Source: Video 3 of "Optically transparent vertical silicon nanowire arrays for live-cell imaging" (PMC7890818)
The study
The authors make vertical silicon nanowire arrays (nominally 1 µm pitch) on transparent glass, so that living cells on them can be filmed by phase contrast, and compare cell behaviour on nanowires and on flat glass.

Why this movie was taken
It illustrates the image analysis. Living MDA-MB-231 human breast cancer cells are filmed by label-free phase contrast, with no fluorescent marker. A convolutional neural network was trained to find and track cell outlines, and its output p(x,y) is overlaid in false colour; colours are not biological signals. Contours are drawn at p = 0.25; the caption does not say whether this is the solid or the dashed line. The 'x' marks each object's centroid, and the number beside it is the current object ID. Single panel, with the frame number printed top left (0 to 260). The caption does not say whether the substrate is nanowires or flat glass. Frame interval and scale are not given.

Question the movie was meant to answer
How well can individual cells be outlined and followed automatically in label-free images, and what do the cells' shape, position and number do over time?

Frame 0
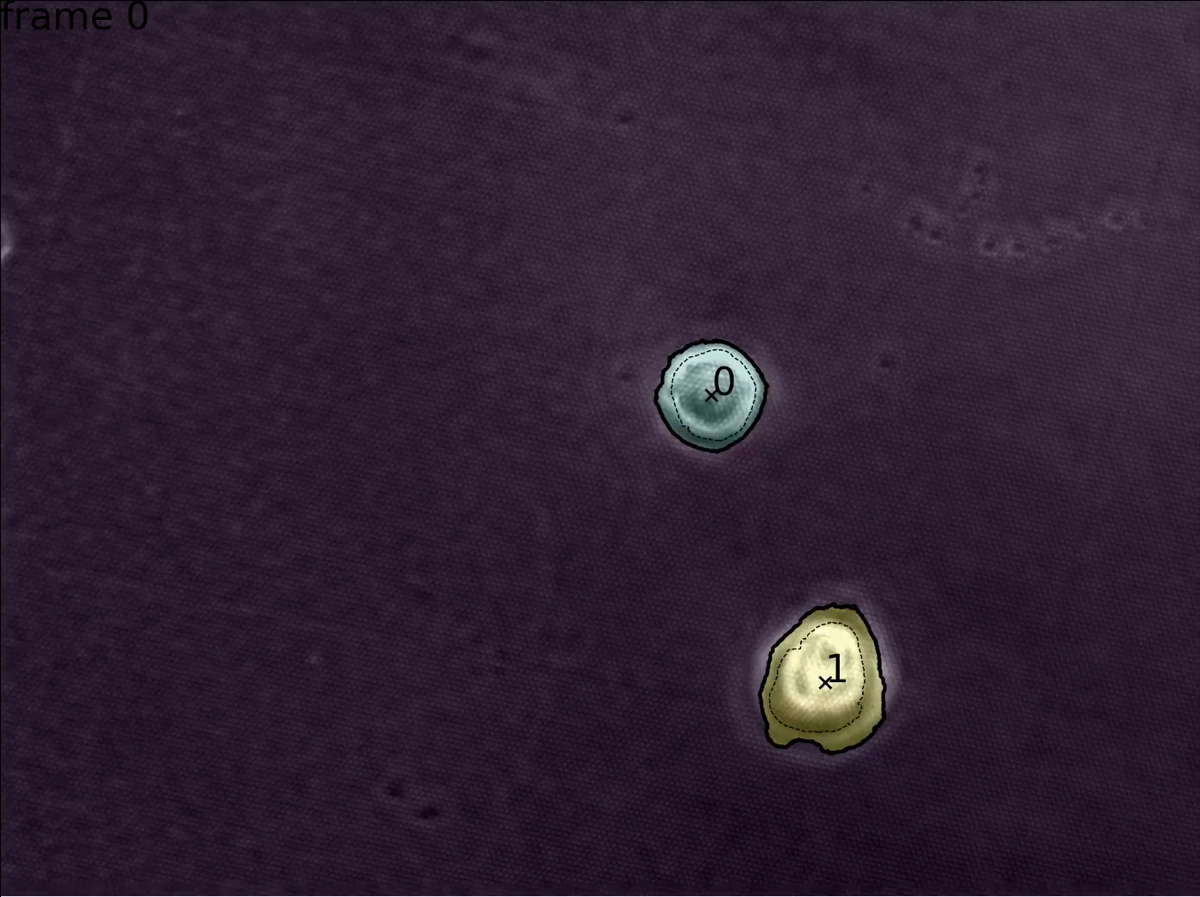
MDA-MB-231 cells are highly motile, mesenchymal-like breast cancer cells. In general, such a cell spreads by pushing out actin-driven protrusions, holding on through integrin adhesions and pulling its rear forward with myosin, and it rounds up when it divides. Nanowires could alter this cycle by limiting where the membrane can adhere: on dense nanopillars other cells rest on the tips and place adhesions nearer their edge [PMC8443752]. The caption names no substrate, but the cells lie on a regular hexagonal lattice with the same spacing and orientation as in the paper's nanowire movie and absent from its flat-glass movie, so this is almost certainly the nanowire array. The movie will test whether a network can follow changes in shape and position from phase contrast alone, where cell thickness and refractive index create the contrast.

At the start, two well-separated cells are tracked, both compact and without long protrusions. Cell 0 is nearly circular with a bright rim, so it is probably tall and weakly spread; if the lattice has its nominal 1 µm pitch, it is about 17 µm across. It could be newly attached, preparing to divide or under stress, and one frame cannot separate these. Cell 1 is larger and asymmetric, with a thick body surrounded by a thinner, notched margin, which fits a cell that has begun to spread, perhaps by lamellipodia. Neither cell shows a clear front and rear, so no direction of migration can be read yet.

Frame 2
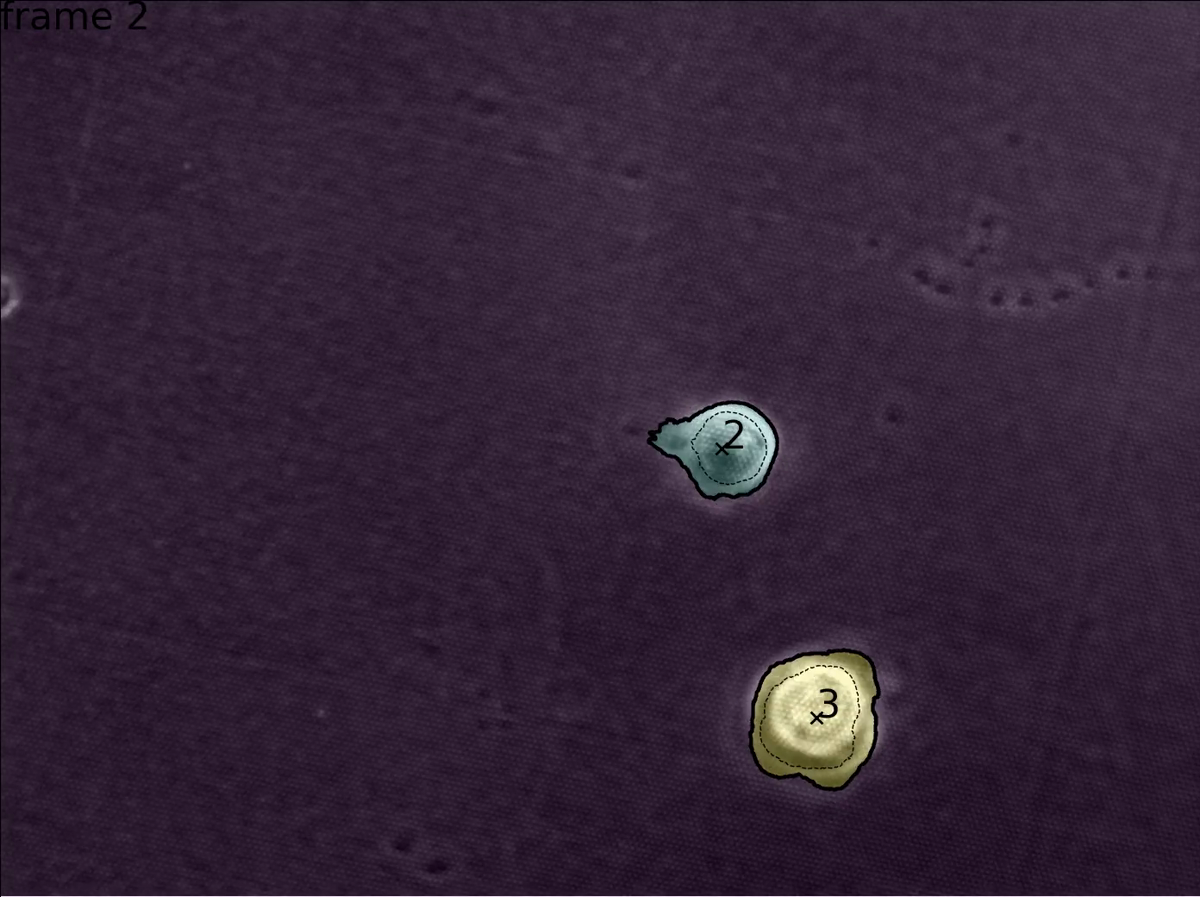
Cell 0, now labelled 2, has broken its symmetry: it stayed round at frame 1, then within one frame interval extended a short, tapered process on one side while its thick body remained round. This is probably local, Rac- or Cdc42-driven actin assembly pushing out the membrane, and it shows that the cell can still protrude. A mitotic round-up therefore becomes less likely, though a blunt bleb-like extension or a remnant adhesion is not excluded. The thick body has hardly followed, so this is protrusion without migration so far.

Cell 1, now labelled 3, keeps remodelling its thin margin. A lobe on its lower flank at frame 1 has been withdrawn, and another now projects from the opposite upper flank. Such competing lamellipodia suggest that no stable front has been chosen, and the cell makes little net progress.

Both cells and the substrate debris jumped together, so most of the apparent displacement is a field shift. The new IDs probably reflect that jump breaking the tracks, as there are still only two cells.

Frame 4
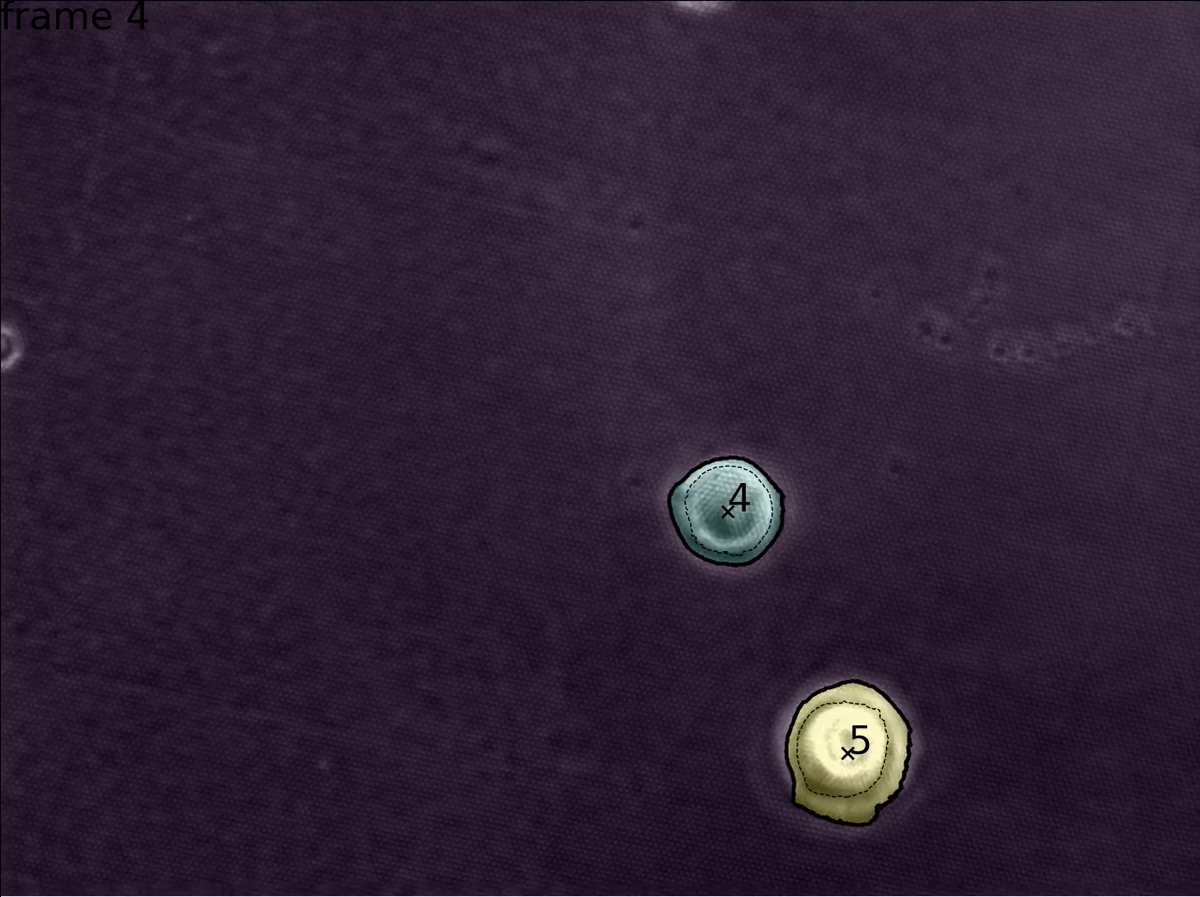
The upper cell has given up its short process within one frame interval. By frame 3 it is a smooth, broad oval with about the footprint it had at the start, and it then stays almost in place relative to the substrate. Its body was slightly smaller while the process was out, so the process was probably drawn back into it rather than turned into new spreading. The protrusion apparently failed to anchor, perhaps because its adhesions did not mature or cortical myosin overcame them.

The lower cell's whole thick body now shifts back and forth. Against substrate marks, it first moves up and leftward by about a quarter of its diameter, then rightward by about two-fifths in one interval, leaving a broad thin skirt with corners on its lower flank. At frame 3 diffraction rings surround it while the lattice around it is still resolved, so the body probably lifted or tilted away from the surface. Such a fast reversal fits a weakly held cell rocking on few adhesions at least as well as rapid switching between competing lamellipodia, and either way it shows no stable polarity.

Not all ID changes come from field jumps: the lower cell kept 3 through the latest jump and became 5 through its own step on a steady field. Focus also drifts, so interior texture changes are unreliable.

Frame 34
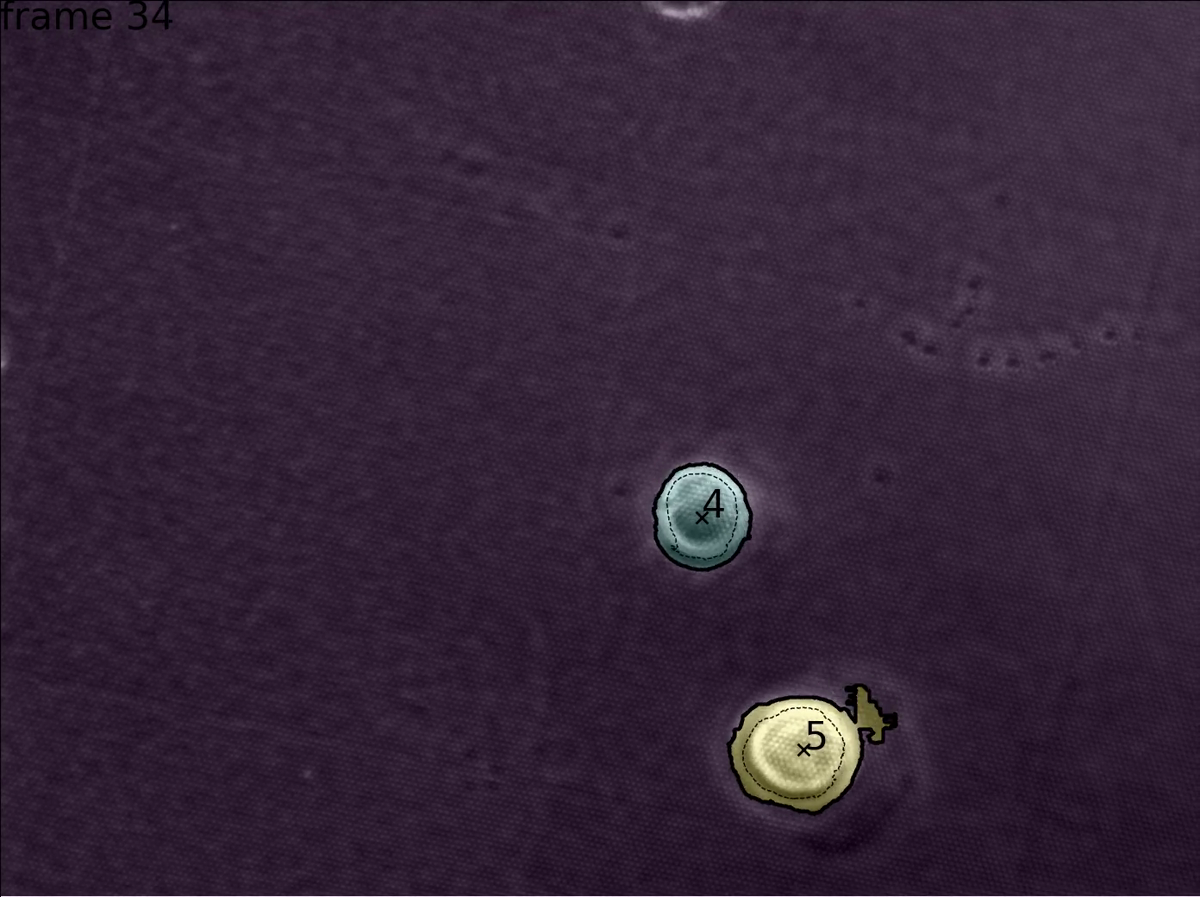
Over thirty frames neither cell travels far. The lower cell is at first loosely held: until about frame 9 its whole body jumps back and forth by up to a third of its diameter. At 5 and 7 it blurs into a bright disc with diffraction rings, while the upper cell stays sharp, so it probably lifts or tilts on few adhesions. The network misses it in those two frames, then gives ID 5 back.

Its movement then becomes smaller, and it builds and withdraws thin protrusions around a thick central body. A broad lobe on its upper flank appears and disappears repeatedly from about 14 to 30, partly through uneven detection. By frame 34 the body lies about a quarter of its diameter left of its start relative to the substrate marks. Protrusion without sustained advance fits lamellipodia that cannot hold one dominant front, perhaps because adhesion or contractile polarity is weak.

A faint arc now extends beyond its outlined right side, and only a jagged patch there is detected. This is probably lamella too thin for the network, though halo is possible, so some apparent retraction may be missed membrane.

The upper cell stays anchored and shows small flank bumps and, at 33 only, a lobe on its top. It then narrows to an oval about a quarter smaller in area, suggesting slight cortical contraction. No division occurs.

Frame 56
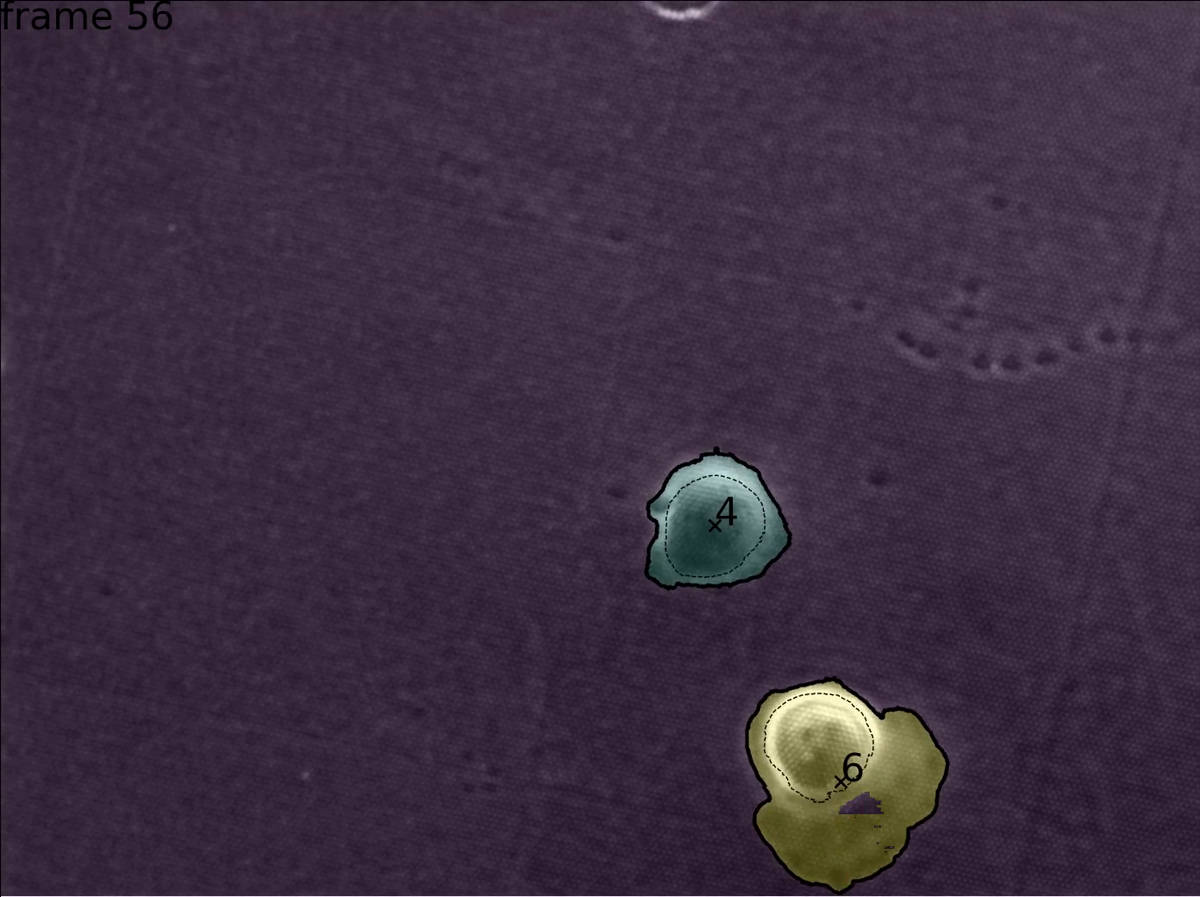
The upper cell has switched from a compact, rounded state to active spreading. It first puts out a small bud on its left flank, then broader lobes to the right and upper left, which merge into an angular margin by about frame 49. Its halo dims as its footprint grows by more than half, so the cell has probably flattened. The corners with concave edge between them suggest discrete adhesions holding against cortical tension. Unlike the process lost early on, this spreading persists, which argues further against mitotic rounding or irreversible stress.

The lower cell carries a wide, thin lamella around its right and lower flanks. The network outlines it intermittently until frame 45 and extensively from 49, supporting the missed-membrane reading at frame 34; the internal hole is probably another detection gap. The thick body drifts left by frame 45, then returns rightward toward the lamella, probably pulled by actomyosin, though net advance is small. The change from 5 to 6 coincides with the lamella's capture and centroid shift, so newly detected membrane can break a track although the cell itself persists.

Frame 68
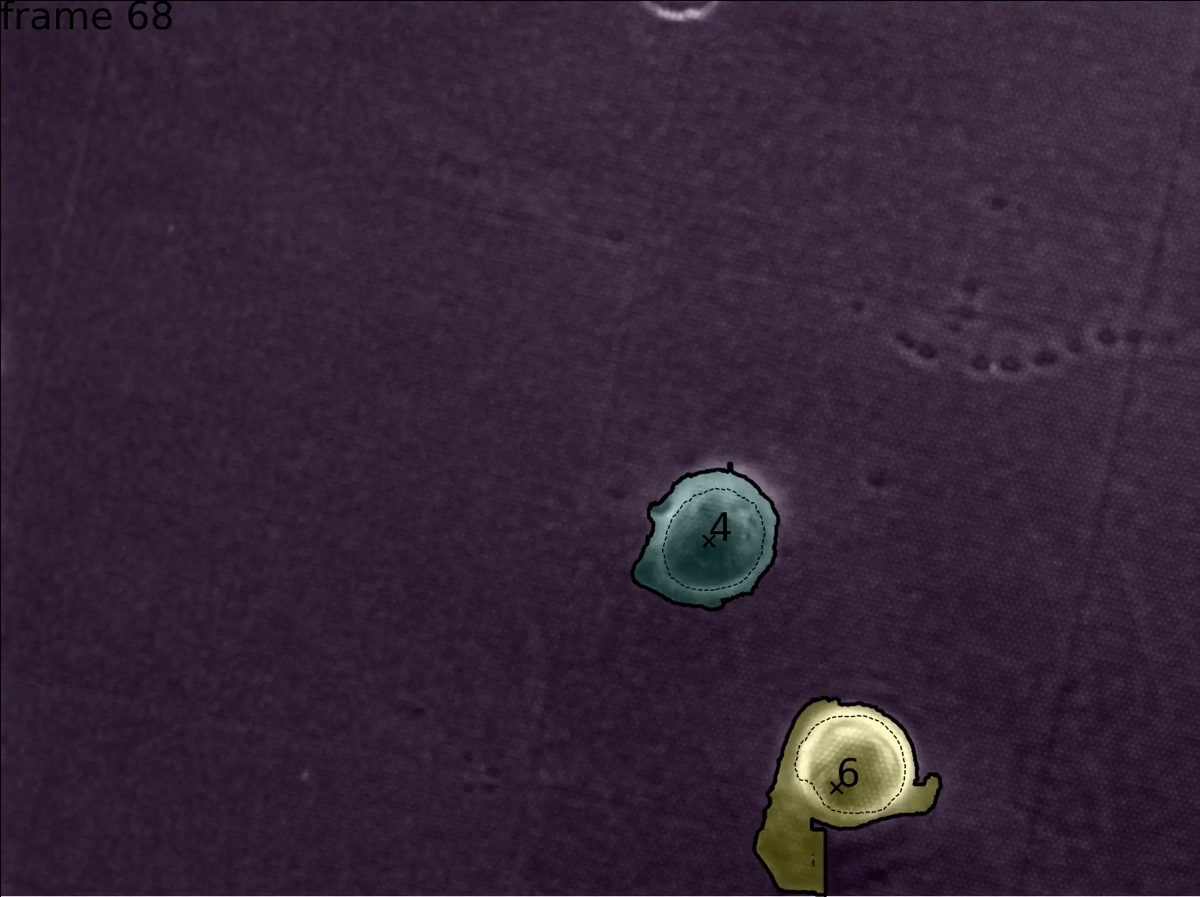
The lower cell is moving its thick body across its own spread lamella. Relative to steady substrate marks, the body advances rightward in small steps by about a quarter of its width. The tip of the right lamella stays nearly fixed while its upper lobe narrows to a short stub, and a thin margin appears behind the body. This fits actomyosin pulling the body toward an anchored front, and it supports the traction suggested at frame 56. The lower lamella flickers in the outline and ends at a straight cut, so its apparent loss is probably mostly missed membrane. The centroid shifts slightly left while the body moves right, so tracking hides this migration, although ID 6 survives.

The upper cell is redistributing its margin rather than spreading further. It loses its right corner, then extends its lower-left corner as the upper edge retreats and the body shifts slightly downward. The left notch persists, probably between lasting adhesions. Weak polarisation is possible, but no sustained migration is established.

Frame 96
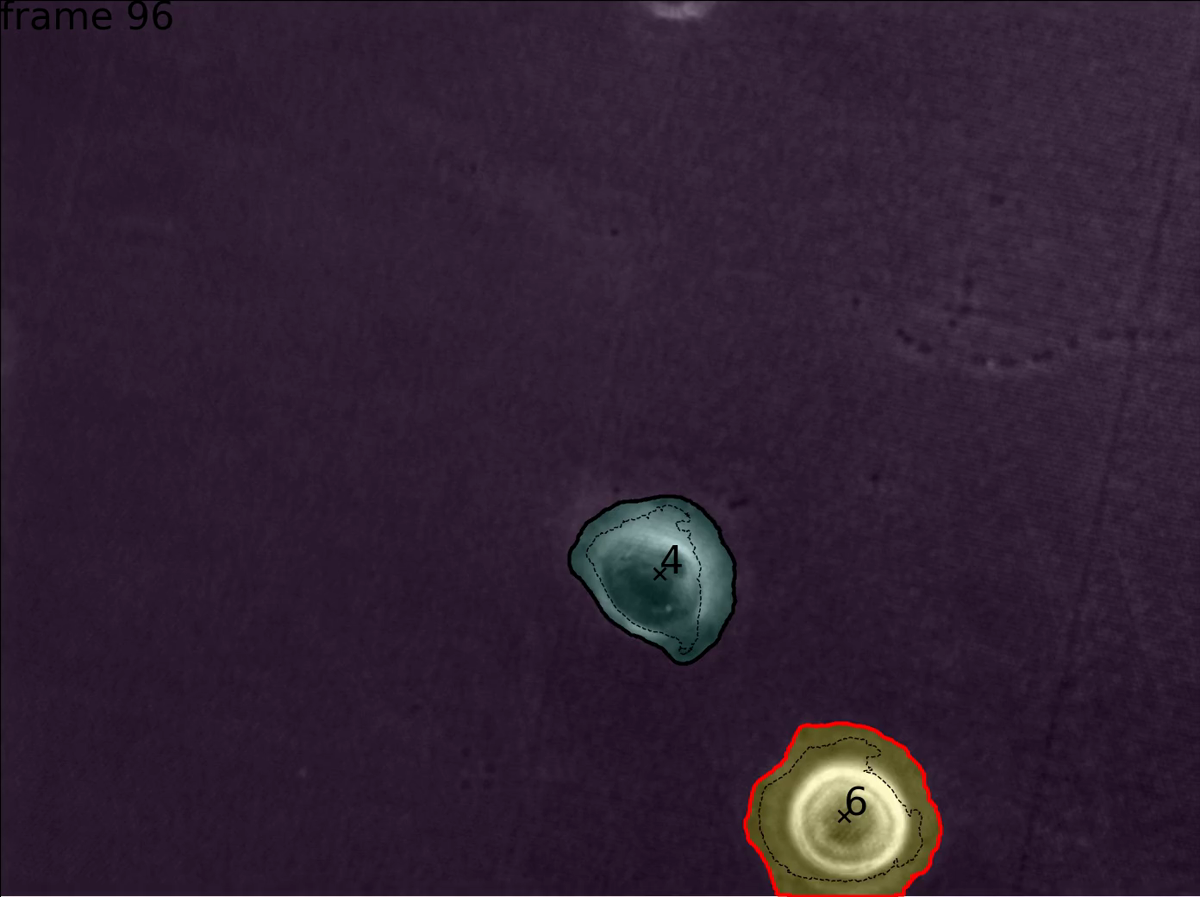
The upper cell completes a migratory step by resolving a contest between two ends. From frame 74 to about 91 it stretches into a spindle: its left margin creeps outward while a tapered process grows on the right. By frame 96 the process has been withdrawn, the left margin has kept its gain, and the thick body has moved left and downward by nearly half a cell width. The slow stretch and faster recoil suggest that tension built up until the right-hand adhesions released, probably under Rho/myosin contraction. This establishes the net translocation missing at frame 68.

The lower cell's body turns from rightward to downward, mostly after frame 82, moving about half its diameter toward the lower lamella while the side margins stay nearly fixed. Traction from that lamella is likely. The network now captures a broad skirt, supporting the missed-membrane reading; its larger area need not mean new spreading. The field edge cuts off the cell, biasing its measured area and centroid.

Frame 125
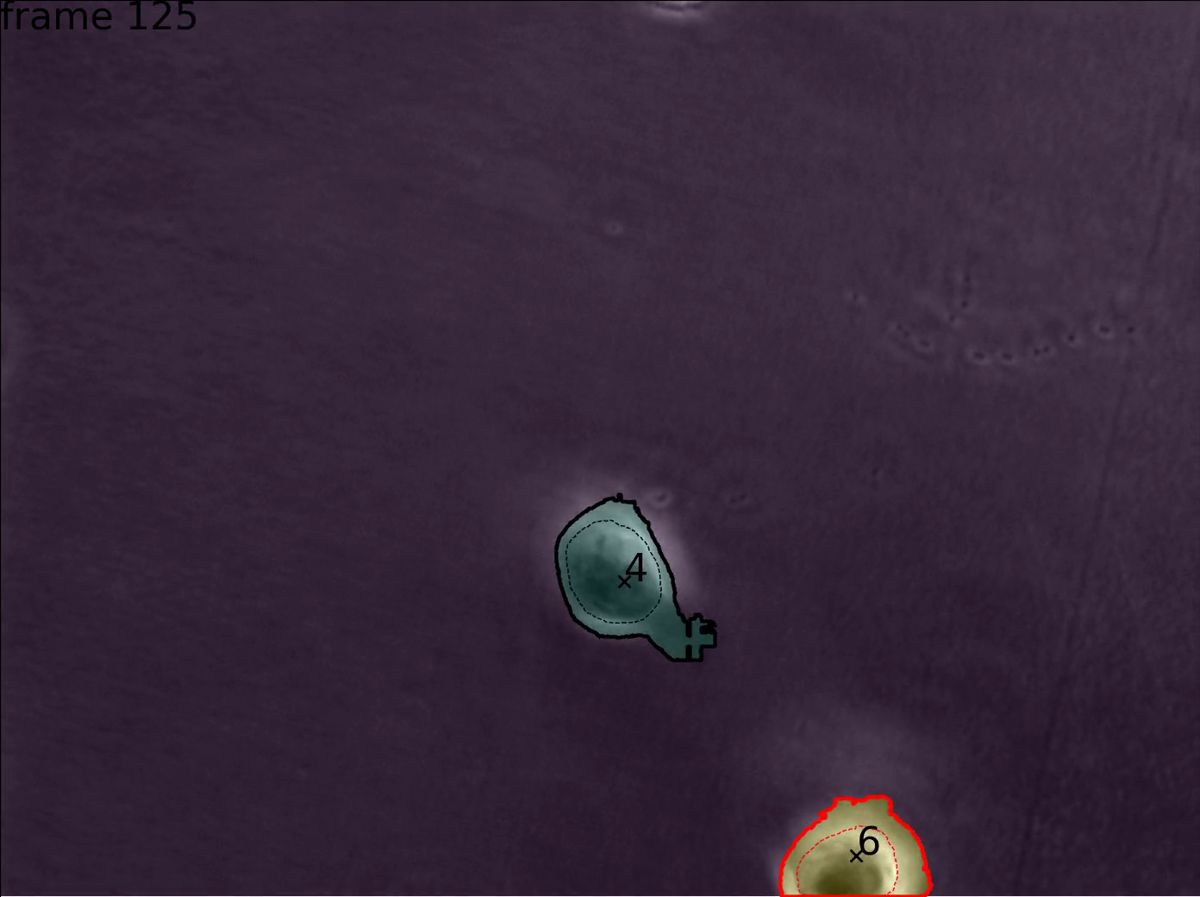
The upper cell enters a second stretch-and-pull cycle. Until about frame 106 it only reshapes its margin. By frame 115 it elongates along a diagonal, its upper-left end advancing and its lower-right end tapering. The lower-right tip then barely moves against the substrate marks, while the far end draws back slightly and the body gathers into a pear with a thin tail. The tail is probably still held by adhesions as actomyosin contracts the body. Unlike at frame 96, these have not released, so net advance is small. The blocky tail tip reflects uncertain detection of thin membrane.

The lower cell continues downward, its body moving about half its diameter. Its upper margin, nearly fixed until frame 106, now retreats with the body, consistent with rear detachment following the traction inferred earlier. Side lobes still flicker, then the outlined skirt narrows; a faint haze above may be undetected lamella or halo. With its front beyond the field, shrinking measured area does not establish contraction. Both IDs persist. Focus changed, so brighter halos alone do not show rounding.

